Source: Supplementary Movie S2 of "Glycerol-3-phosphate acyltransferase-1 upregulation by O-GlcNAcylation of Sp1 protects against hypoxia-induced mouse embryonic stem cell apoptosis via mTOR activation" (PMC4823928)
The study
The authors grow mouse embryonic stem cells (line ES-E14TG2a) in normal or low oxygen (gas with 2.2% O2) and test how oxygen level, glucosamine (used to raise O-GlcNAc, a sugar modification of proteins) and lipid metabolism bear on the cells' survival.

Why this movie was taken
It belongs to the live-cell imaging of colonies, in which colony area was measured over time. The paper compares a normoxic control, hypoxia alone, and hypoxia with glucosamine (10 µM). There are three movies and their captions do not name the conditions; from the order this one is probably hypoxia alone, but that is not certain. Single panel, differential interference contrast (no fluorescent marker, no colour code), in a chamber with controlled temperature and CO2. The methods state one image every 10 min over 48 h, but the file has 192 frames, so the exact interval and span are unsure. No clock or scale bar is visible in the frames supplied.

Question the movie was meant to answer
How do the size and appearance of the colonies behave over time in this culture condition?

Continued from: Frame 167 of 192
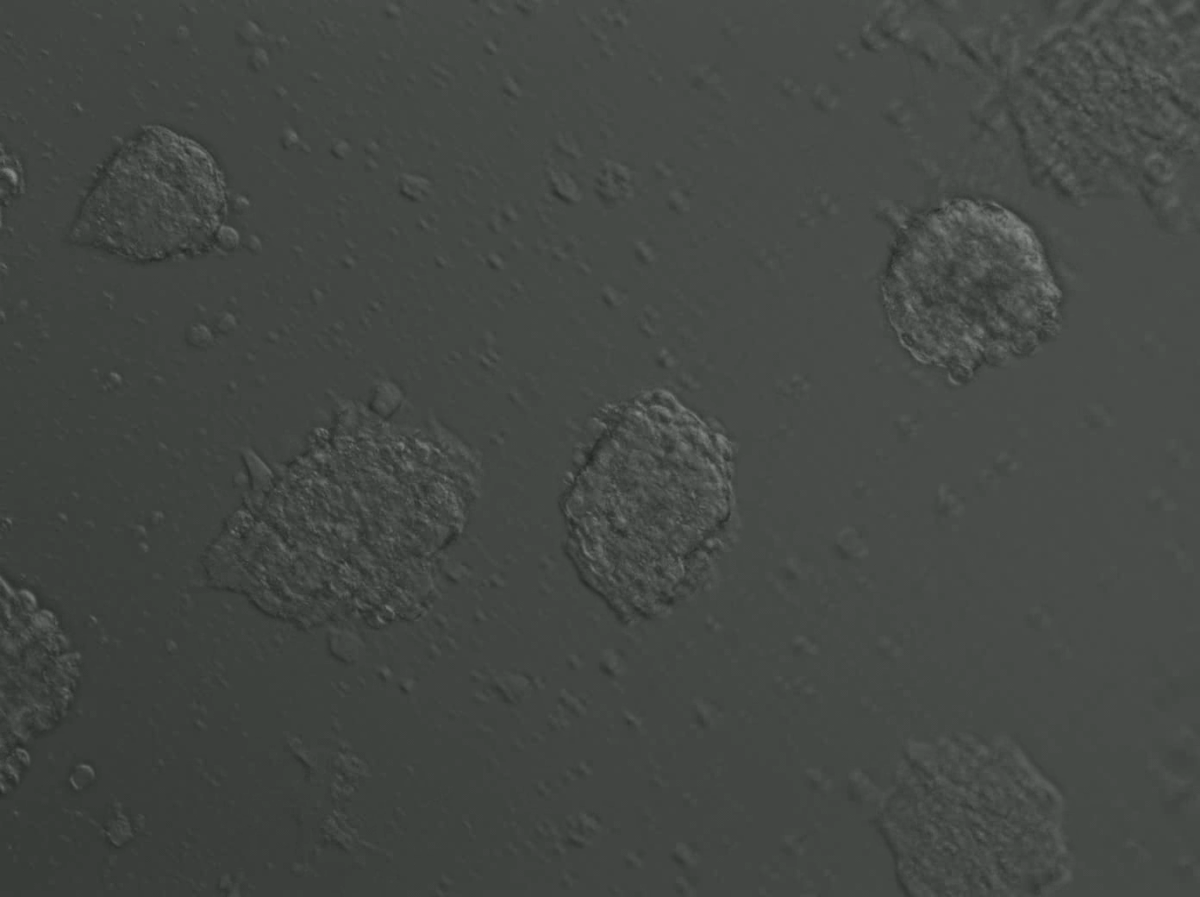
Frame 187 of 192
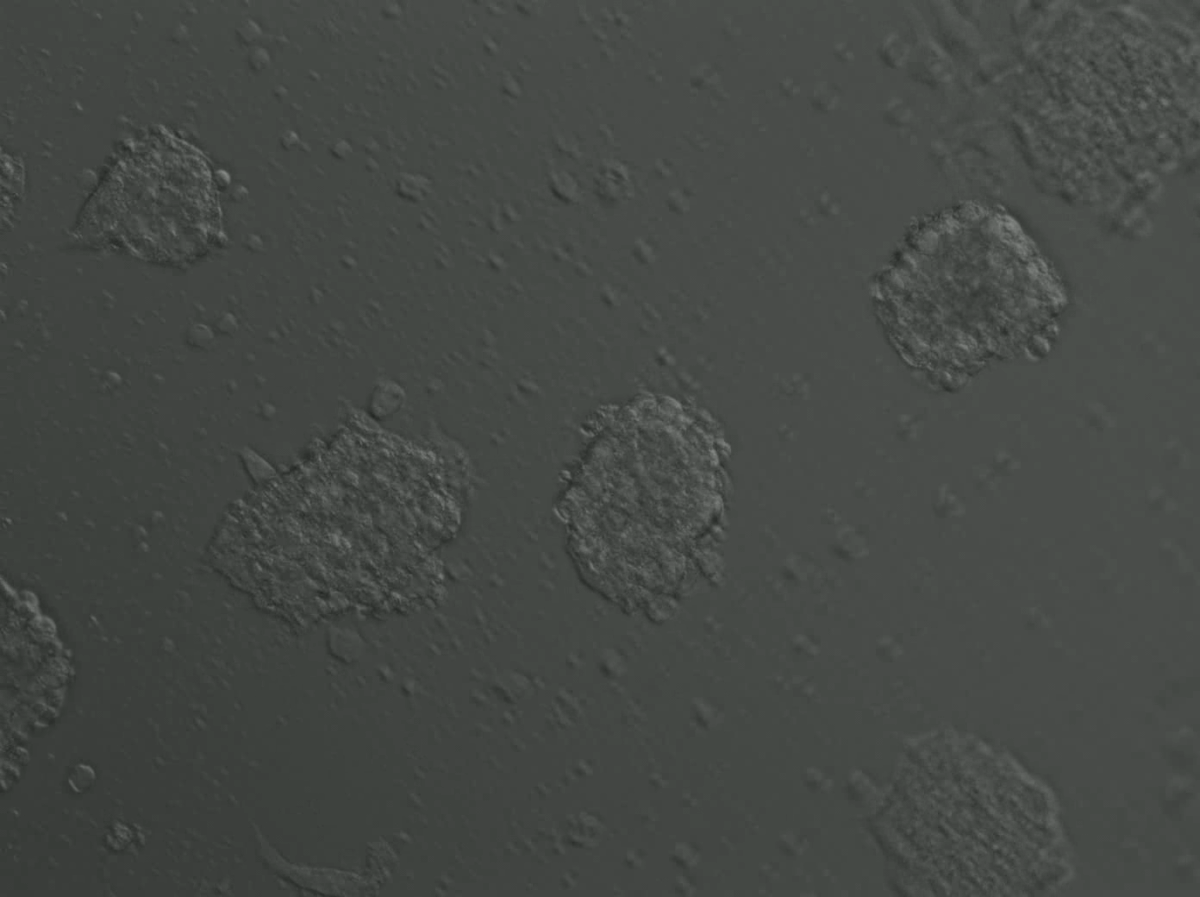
The colonies remain stalled and cohesive: marginal rounding is now widespread, and neither outward growth nor breakup follows. The small colony turns from a smooth teardrop into a knobbly one, its rim studded with round cells or blebs while one corner stays anchored. The spread colony draws in slightly. The central colony holds its area as its surface coarsens into distinct bumps; a round body stands on its upper rim for about ten frames, then disappears between one frame and the next. At 10-15 min per frame that is roughly two hours, long for a bleb, so a rounded whole cell that detached or rejoined is more likely. The outer compact colony becomes angular and rough-edged, perhaps slightly wider, and keeps its bulge. Rounding across colonies with no net gain fits rising contractility or stress, such as limited oxygen or nutrients, better than mitosis alone, but DIC cannot confirm death.

The elongated lower-field cell proves alive again: a spindle cell emerges from the granular patches, contracts, then crawls off as a curved, elongated cell, having probably spread very thin. The star-shaped cell that had collapsed stays a motionless granular clump, which strengthens the reading that it died.

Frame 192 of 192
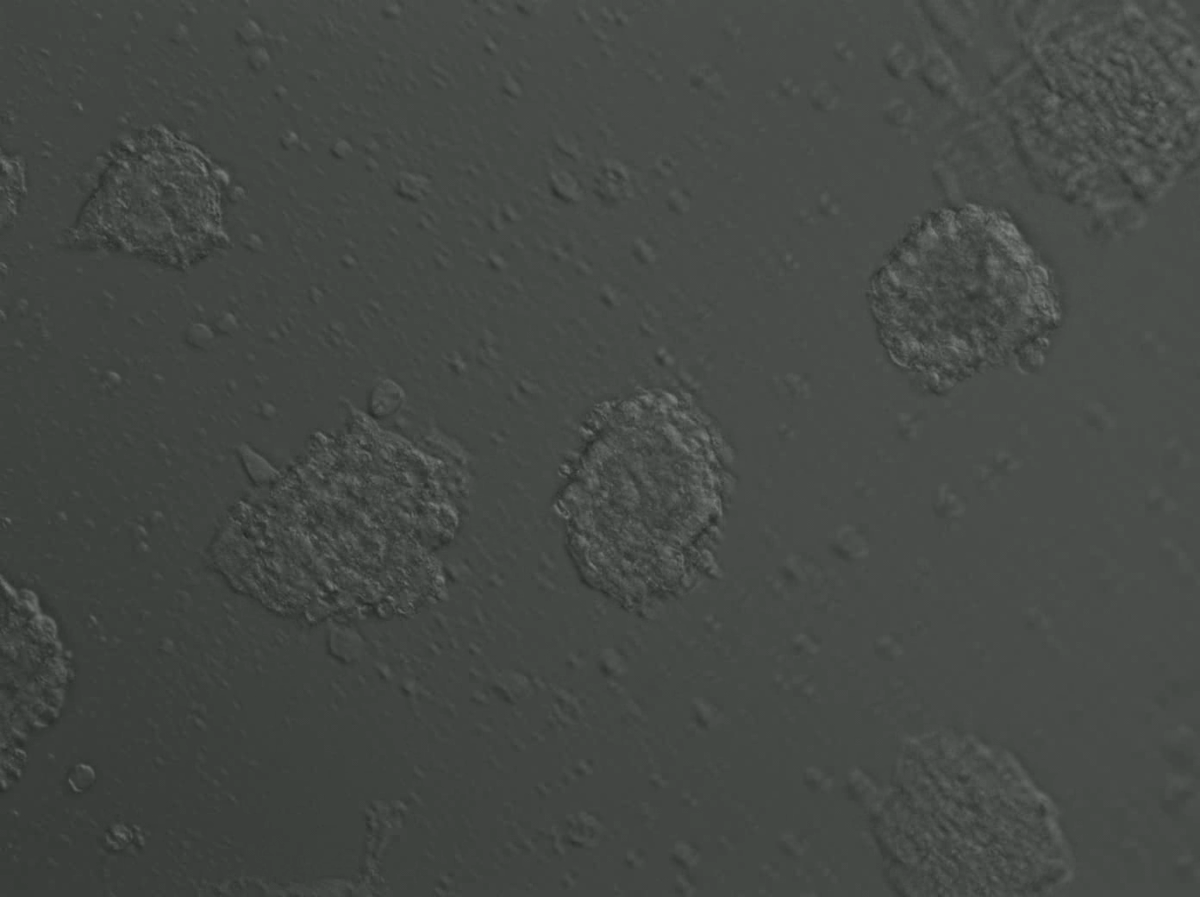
The colonies end the movie cohesive and without further growth, while cells at their edges keep remodelling. The outer compact colony keeps its area and its round bulge, but cells along the adjoining side shift and its rim becomes more uneven. On the central colony a round body swells from the rim and is gone by the next frame. If frames are 10-15 min apart, that favours a bleb over mitotic rounding, which usually lasts longer. The small colony stays anchored at one corner and keeps its prominent round rim body throughout, so this one behaves as a rounded cell rather than a bleb. The spread colony barely changes.

The lower-field spindle cell sends up a thin process, then flattens into faint, granular patches, supporting the view that this appearance means spreading rather than death. A short process also appears between the outer compact colony and its out-of-focus neighbour.

Overall, early expansion gave way to a plateau without colony breakup. Oxygen or nutrient limitation could contribute, but attributing it to hypoxia needs the normoxic control.

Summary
Mouse ES colonies grow by division and spreading while E-cadherin junctions, actomyosin tension and substrate adhesion shape their edges. At 10-15 min per frame the movie lasts about 32-48 h.

In frames 1-49 (to 8-12 h), the central and large spread colonies grew to about 1.4-1.5 times their starting area. The small one withdrew its protrusions and rounded up, and round bodies appeared on several rims. By frame 73 (12-18 h) most of this rounding had reversed. Growth was fastest from about frame 50 to 97, when the central colony passed twice its starting area.

After about frame 97 (16-24 h) growth slowed, and edge extension and retraction nearly balanced. The central colony stopped gaining near frame 130, the spread one near 145 before drawing in slightly, and the small one near 165. By frames 167-192 (28-48 h), rims and surfaces were coarse with rounded cells or blebs, yet no colony broke up. This suggests rising contractility or stress, but DIC cannot establish death. Spindle cells crawled between colonies, and two isolated bodies ended as motionless granular clumps, probably dead.

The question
The movie answers the question partly. Colony size rises, then plateaus: the central colony reaches about 2.5 times its starting area, the outer compact and large spread colonies about double, and the small one about 1.6-1.9 times. Frames 1, 49 and 97 show most of the gain; frames 145, 167 and 192 show the plateau. Appearance shifts from smooth domes and ragged sheets to lobed, coarse-surfaced but cohesive colonies.

The sister movies help. In Movie S1, probably the normoxic control by order, three colonies keep growing to the end, reaching roughly 3.5-5.5 times their starting area with smooth margins. In Movie S3, probably hypoxia with glucosamine, colonies grow to about 2.5-4 times, then slow or level off and turn knobbly late, as here. This fits low oxygen limiting late growth, but the conditions are unnamed and each movie shows one field with a few colonies. Area also cannot separate division, spreading, piling up and death.

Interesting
1. Rim rounding is not by itself a sign of stress. Round cells on several colonies around frame 49 were mostly gone a few frames later, and colonies in Movie S1 also bud and recover (its frames 25 and 49). What sets this movie and S3 apart is late rounding that persists, with growth arrest. Exhausted nutrients or failing ATP supply might weaken adhesion; contraction is the alternative. Confidence is moderate for the pattern, low for cause. Myosin, ATP and histone reporters, with logged oxygen and medium changes, would distinguish them.

2. Spindle-shaped cells crawl outside colonies from about frame 73. One repeatedly spread into thin granular patches and re-formed, whereas a star-shaped cell condensed between frames 143 and 155 and never moved again. Granularity alone therefore does not show death; lasting immobility is the better sign. The cells may be differentiating or another cell type. Confidence is high for the spreading, moderate for the death, low for identity. A membrane label, lineage tracing, Oct4 or Nanog staining and a death dye would test this.

3. Colonies only about doubled in area, well below the cell increase expected from the 11-14 h cycle reported in serum medium [PMC6541595]. Meanwhile small particles between them increased several-fold and a fine speckle built up late; S3 shows the late speckle too, S1 does not. Piling up, slower cycling or cell loss could explain the shortfall, and the particles could be cell fragments or precipitate. Confidence is moderate for the shortfall, low for its cause. Three-dimensional nuclear counts, EdU, and caspase and membrane-integrity dyes would separate these, with a cell-free well to check for precipitate.

